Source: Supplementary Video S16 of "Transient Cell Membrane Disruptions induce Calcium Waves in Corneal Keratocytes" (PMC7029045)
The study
The authors use a multiphoton laser to make a small, transient tear in the plasma membrane of a single corneal stromal cell, and record calcium in that cell and its surroundings. They work with cultured human and mouse stromal cells and with human corneal tissue, under various drugs and media.

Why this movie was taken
It belongs to a set testing candidate calcium pathways in cultured primary human corneal stromal cells. These cells are in DMEM with BCTC (10 µM in the methods, added 1 h before), a blocker of the calcium-permeable channels TRPV1 and TRPM8. Green is the calcium dye Cal-520-AM, brighter when calcium rises. The small red circle near the centre marks the laser target (9 µm region, one 820 nm pulse at full power). Single panel, 20x objective, 1 scan per second, 50 scans. No clock or scale bar is visible; the exact frame of the pulse is not stated.

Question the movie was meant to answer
With TRPV1 and TRPM8 blocked, does calcium change in the targeted cell or in other cells after the laser pulse, and if so where, when and for how long?

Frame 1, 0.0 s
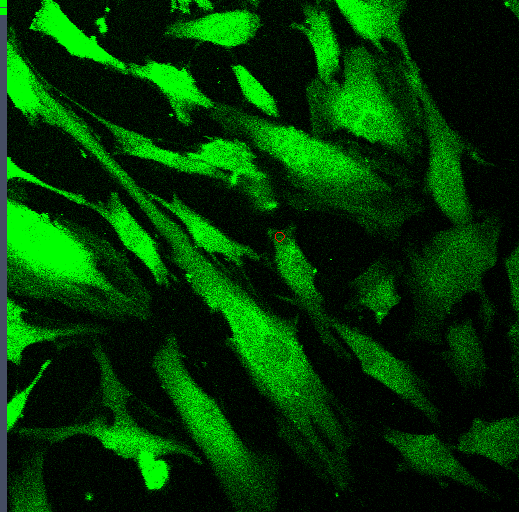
These are primary human corneal stromal cells, the fibroblast-like descendants of keratocytes, spread as long spindles and broad sheets whose processes run close to or over one another. At rest, such cells hold cytosolic calcium near 100 nM, thousands of times below the medium, by pumping it out and into the endoplasmic reticulum. A membrane tear lets calcium run down that gradient. In other cells this entry triggers membrane resealing, and it can be amplified by store release and passed on through gap junctions or released ATP. The pulse will tear one cell with TRPV1 and TRPM8 blocked by BCTC, testing whether the wounded cell and its neighbours need those channels to respond. The tear itself should still admit calcium, so neighbours are the more telling readout.

The targeted cell appears intact and probably at rest: Cal-520 is moderate and fairly even through its body, dimmer in the thin end under the target, with no local flare. Neighbours differ widely, some near saturation, but a single-wavelength dye cannot separate calcium from loading or cell thickness, so each cell must serve as its own baseline. In already saturated cells, a further rise could go unseen. One frame cannot exclude ongoing spontaneous activity.

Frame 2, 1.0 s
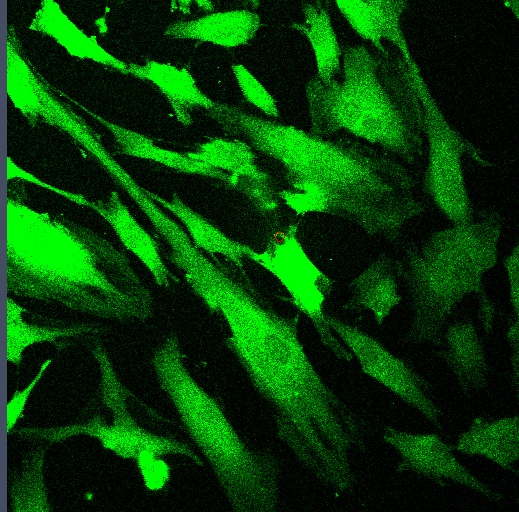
The laser pulse has now torn the targeted cell, and calcium has flooded it within a single scan: Cal-520 goes from moderate to saturated through nearly the whole body. The thin end under the target rises to less than twice its resting level and does not saturate, perhaps because it holds little dye or is already losing some, and the narrow far tail has not yet risen. Filling this fast fits calcium running straight through the tear, perhaps with store release added. With BCTC present, TRPV1 and TRPM8 are evidently not required for this first rise, though its true peak is hidden by saturation.

Calcium is also high in a patch at the near margin of the large cell above the wound, fading into that cell's unchanged body. A faint strand links the patch to the wounded cell, so it could be local calcium entry in the neighbour, transfer through a contact, or an overlapping process of the wounded cell. A short bright process meeting the spindle cell on the other side is equally ambiguous. Other cells remain at baseline.

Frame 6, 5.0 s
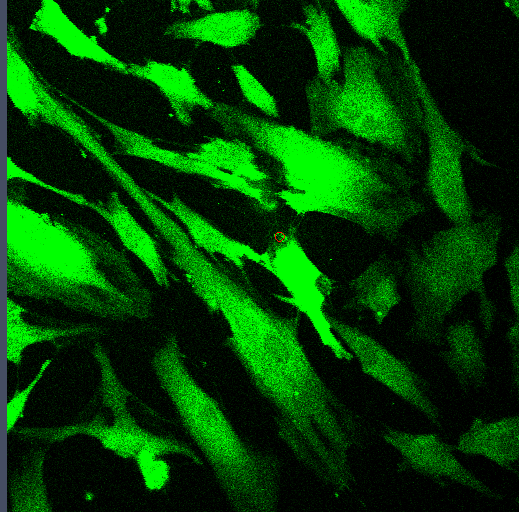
Calcium is now spreading through the wounded cell's neighbours as well as to its own far end, so this spread does not require BCTC-sensitive TRPV1 or TRPM8. In the large cell above the wound, the high Cal-520 patch has expanded from the facing margin deep into the cell body over four scans, which settles the earlier doubt: this is the neighbour's own calcium. If the target circle is 9 µm wide, the front moves at roughly 10 µm/s without fading, too fast for buffered calcium simply diffusing. IP3 and calcium triggering store release in relay probably drive it.

Calcium fills the wounded cell's narrow tail at a similar pace. The spindle cell touching it brightens from its contact end inward, the process of another cell near the wound also lights up, and from about 4 s so does a pointed process crossing the wounded cell near its tail. Their timing fits gap-junction transfer or ATP released from the wound; the frames cannot separate these. More distant cells show no clear change. The wounded cell's body stays saturated, but its thin end under the target has already lost over a quarter of its 1 s signal.

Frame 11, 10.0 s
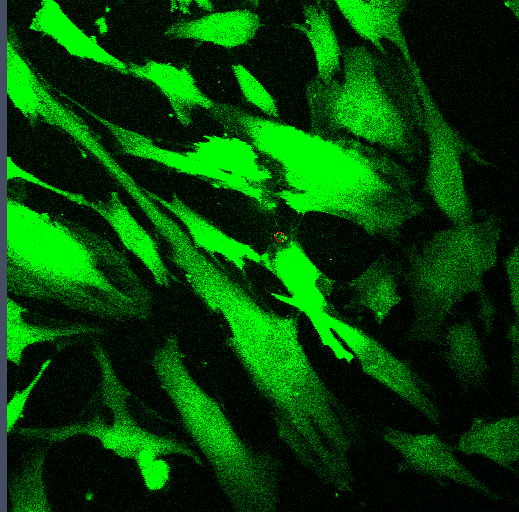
The calcium response is recruiting cells in sequence while the wounded cell's body stays saturated, so TRPV1 and TRPM8 block does not stop cell-to-cell spread. In the cell whose process lit up near the wound, calcium has now spread into the broad body, which saturates by about 7 s. The large neighbour's high zone keeps widening away from the wound, more slowly than before.

A second spindle cell, lying across the wounded cell near its tail, is now joining. The pointed process appears to be its near end, and it fills from the crossing out to the tip by about 7 s. From about 8 s the part emerging on the other side rises too, and the high zone extends into the cell body while the far end stays dim. Spread in both directions from the overlap suggests messengers crossing junctions there, then store release within the cell. A small cell on the other flank, comparably close to the wound, shows no clear rise so far, which weakly favours contact over freely diffusing ATP, though it may lack receptors.

At the target, the wounded cell's extreme margin has fallen below its own pre-pulse Cal-520 level. Calcium returning to rest would not produce that, so dye loss or withdrawal of the edge is likely there.

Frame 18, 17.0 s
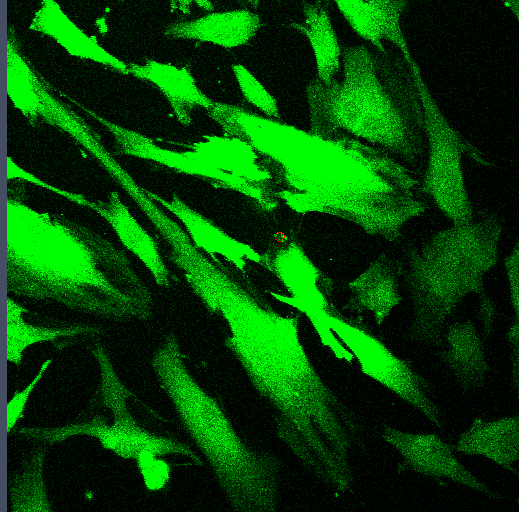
Calcium keeps moving through cells already recruited, and the clearest advance is in the spindle cell lying across the wounded cell's tail. Its high-calcium front travels steadily from the contact end through most of the body by 17 s, at roughly 5 µm/s if the target circle is 9 µm wide, while the tip stays dim. A front that starts at the contact and advances without fading fits store release relayed inside the cell, probably triggered by IP3 or calcium crossing a junction. ATP acting first at the near end remains possible.

In the large neighbour, calcium now rises slowly toward both ends. The broad cell running alongside the wounded cell also brightens in its middle from about 10 s, a weaker and later response. From about 15 s the small flank cell begins a slight rise.

Most of the wounded cell remains saturated, so calcium clearance or resealing cannot be judged there, but its wound end dims further and the strip below its pre-pulse level widens, as continued dye loss or retraction would give. Even late recruitment therefore persists under TRPV1 and TRPM8 block.

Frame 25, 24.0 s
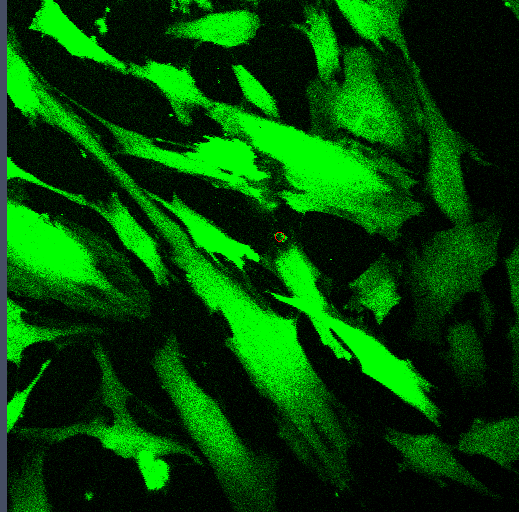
The calcium wave finishes crossing the overlying spindle cell, saturating it almost to the far tip by 24 s. The front does not slow or fade as it travels from the contact, which strengthens the case for store release renewing the signal along the cell. There is no sign of recovery behind it, so release, and possibly store-operated entry, still matches or exceeds pumping.

The small flank cell has clearly responded: Cal-520 climbs gradually by more than half to a peak near 23 s, with no clear front. A cell near the wound responding this late weakens the argument that contact alone carries the signal; slowly diffusing ATP or a weak junctional link could explain the delay. The broad cell's rise also extends from its middle toward its narrow end.

In the wounded cell, dimming extends a little farther from the wound end, where more of the margin lies below its pre-pulse level, while the rest stays largely saturated. That pattern suits dye leaking through an unsealed tear better than calcium falling locally. The large neighbour is just past its maximum: its saturated area has begun to shrink and its wound-facing margin to dim. With TRPV1 and TRPM8 blocked, responses therefore persist beyond 20 s.

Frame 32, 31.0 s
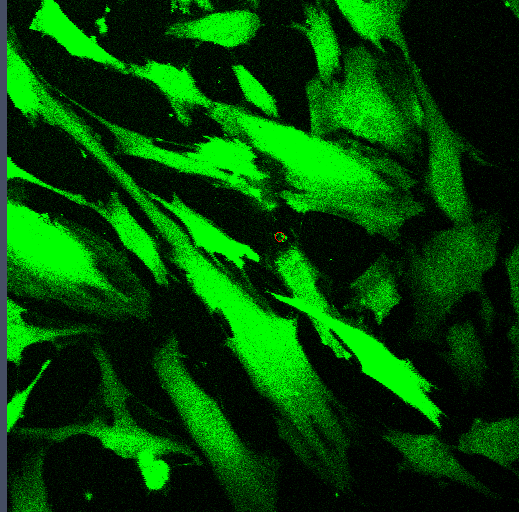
Calcium has now reached a cell beyond the first neighbours. The broad sheet-like cell on the far side of the large neighbour, which the wounded cell does not visibly touch, brightens from about 25 s in the lobe facing that neighbour, and the rise then spreads along the lobe away from it. A strip at this cell's opposite edge, possibly another cell, is also starting to rise. This second-tier recruitment fits relay through the large neighbour, or ATP arriving late, and it too occurs with TRPV1 and TRPM8 blocked.

The wounded cell is losing its Cal-520 signal along most of its visible body, no longer just at the wound end. The overlying spindle cell stays saturated, so focus or general bleaching is unlikely. Either the tear has sealed and pumps are clearing calcium, or dye is still escaping. The wound-to-tail progression and the sub-resting level at the wound end lean toward leak, and one dye cannot decide. The fading leaves the spindle cell's near end exposed across the wounded cell, a long overlap with ample room for junctions.

The large neighbour's saturated area has shrunk by more than a quarter from its maximum, and the cell whose process lit up near the wound is declining similarly, so clearance has begun in both. The small flank cell slips back, a weak and fairly brief response.

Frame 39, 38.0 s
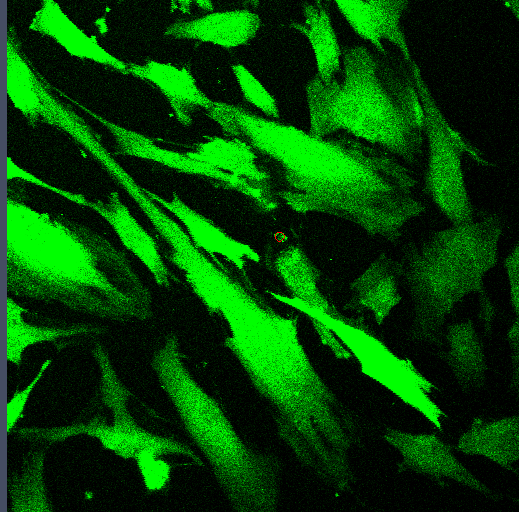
Recovery is well advanced in two of the early neighbours: the large cell's saturated zone has shrunk from its edges toward the middle to about half its maximum, and the cell whose process lit up near the wound has fallen by a similar share. The large cell was not itself targeted and keeps its outline, so its decline more probably reflects calcium clearance than dye loss. Pumps returning calcium to the endoplasmic reticulum and out of the cell are probably overtaking release and entry. No recovery front crosses the cell. The thicker centre may simply stay above the display ceiling longer.

Recovery does not follow the order of recruitment. The first spindle cell, which responded within seconds, and the late overlying spindle both stay high, whereas the flank cell has already lost most of its rise. Cells therefore differ in dye load, release strength or triggering signal. In astrocytes, junctional spread gives persistent calcium and ATP gives transient, more distant rises [PMC5640625], a possible parallel here. The saturated spindle also argues against general bleaching.

In the cell beyond the large neighbour, the facing lobe is just past its maximum, near 33 s, while the strip at its opposite edge is still peaking. The wounded cell dims a little further, with leak and clearance unresolved. With TRPV1 and TRPM8 blocked, responses thus last well over 30 s.

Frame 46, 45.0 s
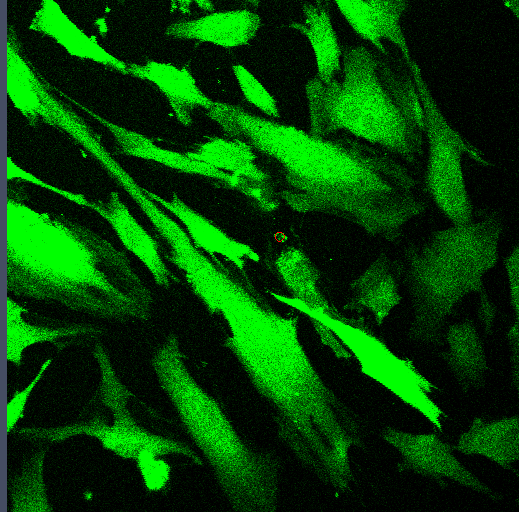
Calcium clearance continues in the large neighbour and in the cell whose process lit up near the wound. The large cell's Cal-520 signal falls smoothly on all sides, and its formerly saturated middle is now grainy, so the core itself is dropping below the display ceiling. The other cell also dims across its broad body. Pumping now probably exceeds release and entry in both, but neither has clearly levelled off. The cell beyond the large neighbour is fading too, so its late response is already reversing.

The overlying spindle cell stays saturated to its tip, about 20 s after its wave finished. Sustained store release or store-operated entry could hold it there, or calcium may be falling unseen above the ceiling. The broad cell alongside stays raised in its middle, and in the latest scan Cal-520 more than doubles at its far end, until now at baseline. This is a distinct new rise, although a single scan cannot yet show whether it will travel.

The wounded cell now dims only slightly and keeps visible dye. Slowing loss fits a tear that has at least partly sealed, though bound or compartmentalised dye would also remain. TRPV1 and TRPM8 block therefore leaves both a long response and its gradual recovery in place.

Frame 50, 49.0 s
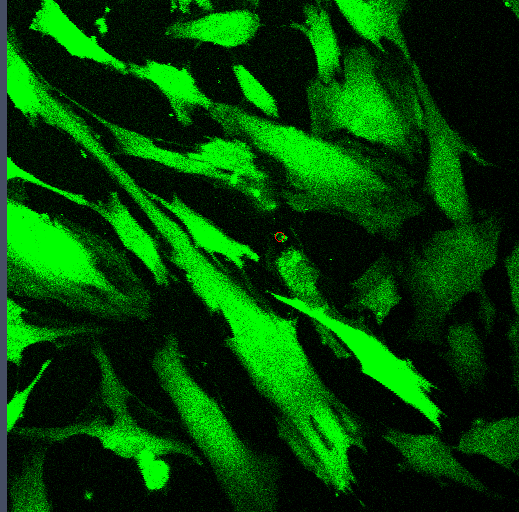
The broad cell alongside the wounded cell is now carrying a second, separate calcium rise from the end farthest from the wound. The brightening that appeared at 45 s keeps climbing scan by scan at that end and spreads back toward the body, at roughly 10 µm/s if the target circle is 9 µm wide. Growth from one end without fading suggests regenerative store release, probably IP3-driven. Its position argues against direct transfer from the wounded cell; a distant contact, ATP relayed by responding cells, or spontaneous activity could each have triggered it.

The large neighbour keeps dimming slowly as clearance continues, while the overlying spindle cell remains saturated. The wounded cell's body holds its residual dye almost unchanged, so sealing stays likely but unproven.

With this last scan, TRPV1 and TRPM8 block has prevented neither the wounded cell's rise nor spread to neighbours, with activity outlasting the recording. The companion movie without inhibitor (Video S15) looks similar: rapid filling of the wounded cell, sequential recruitment of contacting cells and a further cell responding from about 40 s. One field of each cannot exclude partial inhibition.

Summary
Corneal stromal cells keep cytosolic calcium low by pumping it out and into the endoplasmic reticulum, so a membrane tear lets it rush in. Before the pulse (0 s) the target cell's Cal-520 signal was moderate. By 1 s calcium had saturated nearly its whole body and risen at the large neighbour's facing margin. By 5 s the rise had spread deep into that neighbour, into the spindle cell on the opposite flank and into the process of another cell, whose body saturated by about 7 s.

A second spindle cell, lying across the wounded cell's tail, lit up from about 4 s in its near end and from about 8 s carried a wave along its body, nearly complete by 24 s. From about 25 s a cell beyond the large neighbour responded. Unfading fronts suggest relayed store release, with IP3, calcium or ATP as probable triggers. The wounded cell faded from its wound end, whose margin fell below its resting signal, so dye leak or retraction probably contributed there; clearance may add elsewhere. The large neighbour was declining by 24–31 s, whereas the overlying spindle cell stayed saturated. From 45 s the broad cell alongside showed a separate rise at its far end.

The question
Yes: with BCTC present, calcium rose in the targeted cell and in several neighbours. The wounded cell saturated by 1 s and faded from its wound end, broadly by 31 s. The large neighbour rose from 1 s, peaked near 15 s and was still clearing at 49 s; the overlying spindle cell's body responded from about 8 s and was still saturated at the end (24, 38, 49 s). The broad cell rose in its middle from about 10 s. A small flank cell rose from about 15 s, peaked near 23 s and then fell. The cell beyond the large neighbour rose from about 25 s, peaked near 33 s and was fading by 45 s. Many other cells showed no clear change.

The movie answers where and when clearly but duration only partly, because of saturation, possible dye leak and its 50 s length. In human corneal keratocytes, 20 µM BCTC blocks the menthol-evoked calcium rise [PMC6262029]; here the dose was 10 µM. TRPV1 and TRPM8 appear unnecessary for the response, if the block was complete. The companion movie without inhibitor (Video S15) shows a similar sequence, but one field of each leaves partial inhibition possible.

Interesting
The broad cell's late rise began at the end farthest from the wound and ran back at roughly 10 µm/s (45–49 s). It could reflect a distant contact, relayed ATP or spontaneous activity. I am confident of the rise, not its cause. A late cell also responds from about 40 s in Video S15. Longer unwounded recordings, with apyrase and gap-junction blockers in replicate fields, would separate these.

Cells recovered out of order: both spindle cells stayed high, while the flank cell and the cell beyond the large neighbour rose late and fell within about 20 s. In astrocytes, gap junctions carry persistent rises and ATP carries transient, distal ones [PMC5640625], so two routes could act here too, although dye load or store-operated entry could also explain the difference. The difference is clear, the mechanism uncertain. A ratiometric or lower-affinity indicator, with calcium removed or store-operated channels blocked after the wave, would test it.

A small rounded, dim protrusion appears on the wounded cell's flank by 1 s, absent at 0 s and faint by 24 s. It could be a membrane bleb, which in other cells can follow injury and help isolate damage. Confidence is low, since a neighbouring structure could look similar. A membrane marker with annexin A1 or ESCRT-III reporters, plus an impermeant dye to time resealing, would test it.

